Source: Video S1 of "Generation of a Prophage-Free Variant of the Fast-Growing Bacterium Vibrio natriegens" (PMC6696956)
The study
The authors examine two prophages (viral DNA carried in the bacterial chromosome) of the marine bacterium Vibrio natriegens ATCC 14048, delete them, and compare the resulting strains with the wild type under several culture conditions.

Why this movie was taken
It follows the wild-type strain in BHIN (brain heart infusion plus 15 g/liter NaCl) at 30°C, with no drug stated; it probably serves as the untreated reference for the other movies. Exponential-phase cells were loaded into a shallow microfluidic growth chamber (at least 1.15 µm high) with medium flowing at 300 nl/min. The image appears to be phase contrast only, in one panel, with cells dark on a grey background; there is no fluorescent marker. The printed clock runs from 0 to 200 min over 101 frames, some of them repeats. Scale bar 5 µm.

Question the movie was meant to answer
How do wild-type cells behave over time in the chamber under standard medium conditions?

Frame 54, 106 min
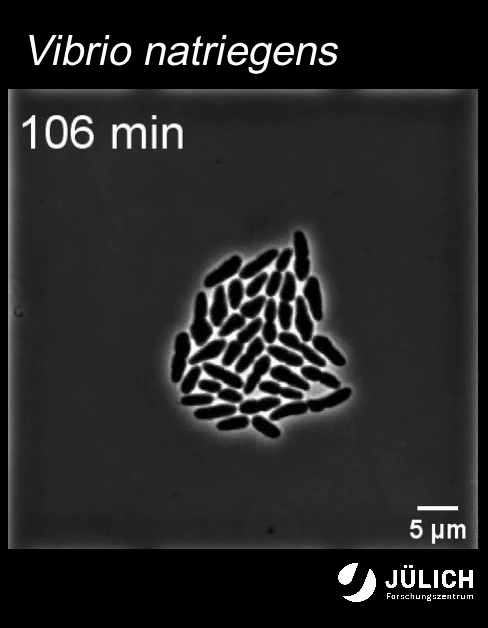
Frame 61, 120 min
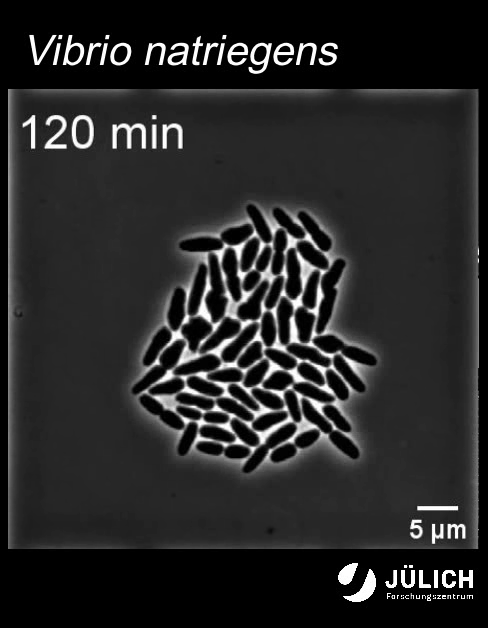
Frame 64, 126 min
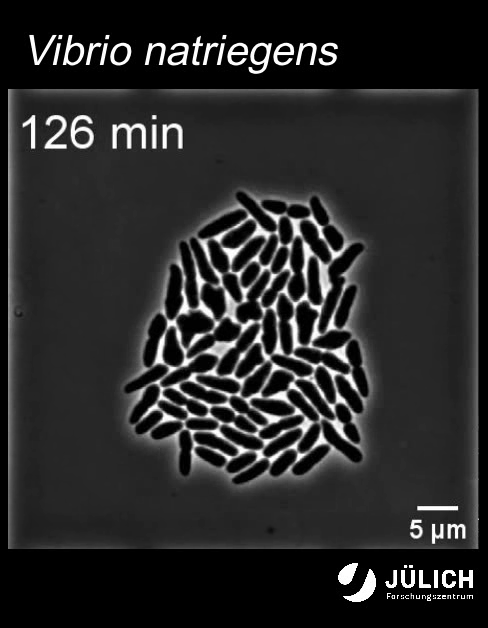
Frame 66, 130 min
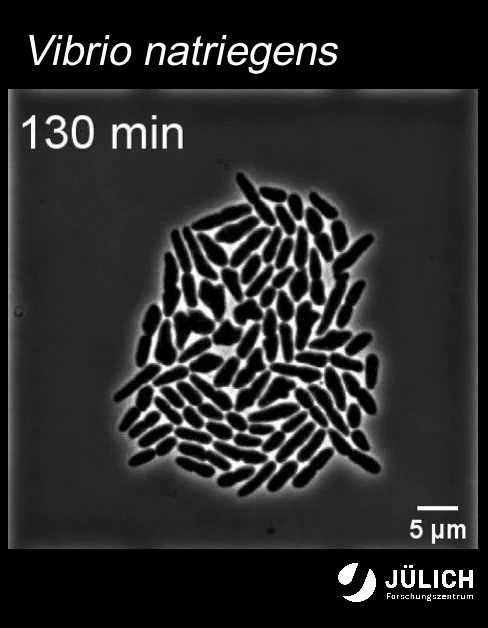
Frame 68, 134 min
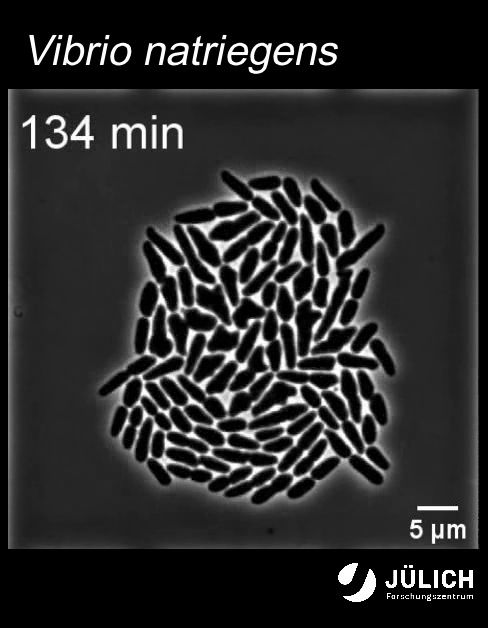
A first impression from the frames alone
Lobed and branched cells arise at several interior sites in untreated wild type, while nearly all rim cells stay rod-shaped. Seen: one rod bulges from about 96 min. By 120-134 min club, wedge, hooked and multi-pointed cells sit at several interior places separated by ordinary rods, and by 142-160 min some have three or four points. The rim is almost entirely rods. The founders and the first three generations looked regular at the same place in the chamber. Established: branching or loss of rod shape usually needs a wall-synthesis or division defect, or squeezing in a channel thinner than the cell. Inference: near-simultaneous onset at several sites fits a shared trigger (roof contact, lateral pressure, local chemistry) better than one mutant cell, but an early-inherited wall defect spread by growth is not excluded. The background does not mention the phenotype in drug-free wild type.

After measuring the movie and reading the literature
Unstressed bacteria lose rod shape near chamber centre
In one drug-free movie, wild-type Vibrio natriegens start as neat rods, but from about 100 minutes a minority from several family branches (11 of 100 cells at 126 minutes) become swollen, lobed or branched near the middle; squeezing by the chamber roof is the likeliest cause but was not tested.

The cause is untested: height was not measured, and no second drug-free movie passes about 90 min. What follows is one colony.

Video S1 is the drug-free reference of a prophage study. Its founders give regular rods for about an hour and a half. A bulge then forms in one cell on the left flank at about 96 min, and by 120-142 min there are clubs, wedges, hooks and many-pointed cells. In sampled frames to 58 min no cell exceeds 1.50 µm in greatest width. Abnormal cells number 1/40 at 102 min, 8/77 at 120, 11/100 at 126 and 24/206 at 144. Colony area keeps doubling every 18-19 min.

The first reading needs correcting. The first bulging cell has open space on one side. Rim and interior rates do not differ before 132 min, and not significantly at 150-156 min. The abnormal cells are central: 7/23 within 8 µm of the chamber centre at 126 min, against 4/77 outside, though this contrast is missing at 150 min. Distance to the chamber centre beats depth from the rim, but it is hardly better than distance to the colony's own centre, which lies at most 3.3 µm away. Roof and crowding therefore cannot be cleanly separated.

Traced back by optical flow, abnormal cells come from 4 of 4 branches present at 34 min and 6 of 8 at 54 min, with mild clustering. One late mutant is rejected; a trait of the founder pair is not.

Untreated wild-type colonies in Video S3 reach the same size with 0/88 wide cells, but stop before the onset time. In Video S2 both strains gain wide, wedge-shaped cells by 140 min (7/139 and 12/115), under mitomycin. Spontaneous prophage induction in wild type, 0.13-0.61% at 2 h (Fig. 4), is too rare to explain 11/100.

The likeliest cause, at about even odds, is squeezing. The chamber is 'at least 1.15 µm' high and cells look 1.34-1.38 µm wide. Pressed E. coli bulge irregularly within 60-90 min without slowing (PMC4471898). Against this, the first generations were regular at the same place.

The paper does not describe the phenotype in the passages, Figs 3-4 or supplement examined. It is a probable new case of a known mechanical effect, and a caution: misshapen cells in such chambers need a late drug-free control. The deciding test is taller chambers and roofless pads, both strains, past 150 min.

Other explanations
1. In-plane pressure or jamming in the colony, without roof contact (20%). For: central and, at 132-144 min, interior excess; colony centre predicts nearly as well as chamber centre. Against: the first bulge is a rim cell; depth from the rim predicts worse; no lobed cells in the 88-cell S3 colony.
2. Inherited wall or division defect (10%). For: mild clustering by 54-min branch, two of eight branches with none. Against: 4 of 4 branches at 34 min are affected. A trait of the founder pair, expressed late, is not excluded.
3. Local chemistry, such as oxygen, pH or a secreted product (10%). For: central excess. Against: area growth does not slow; similar-sized S3 colony normal. Not measured.
4. Light damage or residual drug (7%). Time-linked onset allows it; light dose not found in the passages read.
5. Spontaneous prophage activity (2%). Against: reported spontaneous induction is 0.13-0.61% in wild type at 2 h (Fig. 4), far below 11/100 cells; prophage-free cells in S2 also become misshapen, though under MMC. Drug-free prophage-free cells after 100 min were not filmed.
6. Artefact or overlap (1%). Shapes persist across frames.

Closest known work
Nearest, PMC4471898 (opened at passages; E. coli under compression, Sci Rep 2015): same - wild-type rods grow into irregular shapes with bulges in 60-90 min, keep their growth rate and divide; recovery takes 2-4 generations after release. Differs - deliberate pressing to 0.8-0.9 µm. What is left as new: V. natriegens in a routine shallow chamber, a minority of cells, late and patchy onset, several lineages, no measured force. It also cites E. coli becoming irregular in channels narrower than the cell (that paper not found).
PMC4601790 (abstract only): model of Min oscillation in flattened, irregular E. coli.
PMC4916385 (abstract only): carboxypeptidase mutants and shape, relevant to the wall-defect rival.
PMC6696956 (source, opened): same cells, phenotype not described in passages read. Two searches for V. natriegens shape or branching found no report.

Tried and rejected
The first segmentation had a wrong scale bar and caught the chamber edge; discarded. That of a check still caught the bottom edge; later counts exclude it. The first tracing run returned nothing and was rerun. A rim-versus-interior rule was rejected for onset. One late mutant cell was rejected by lineage. My own claim that chamber position clearly beats colony position was tested and weakened. Late frames were not used to judge recovery because contrast changes once the chamber fills.

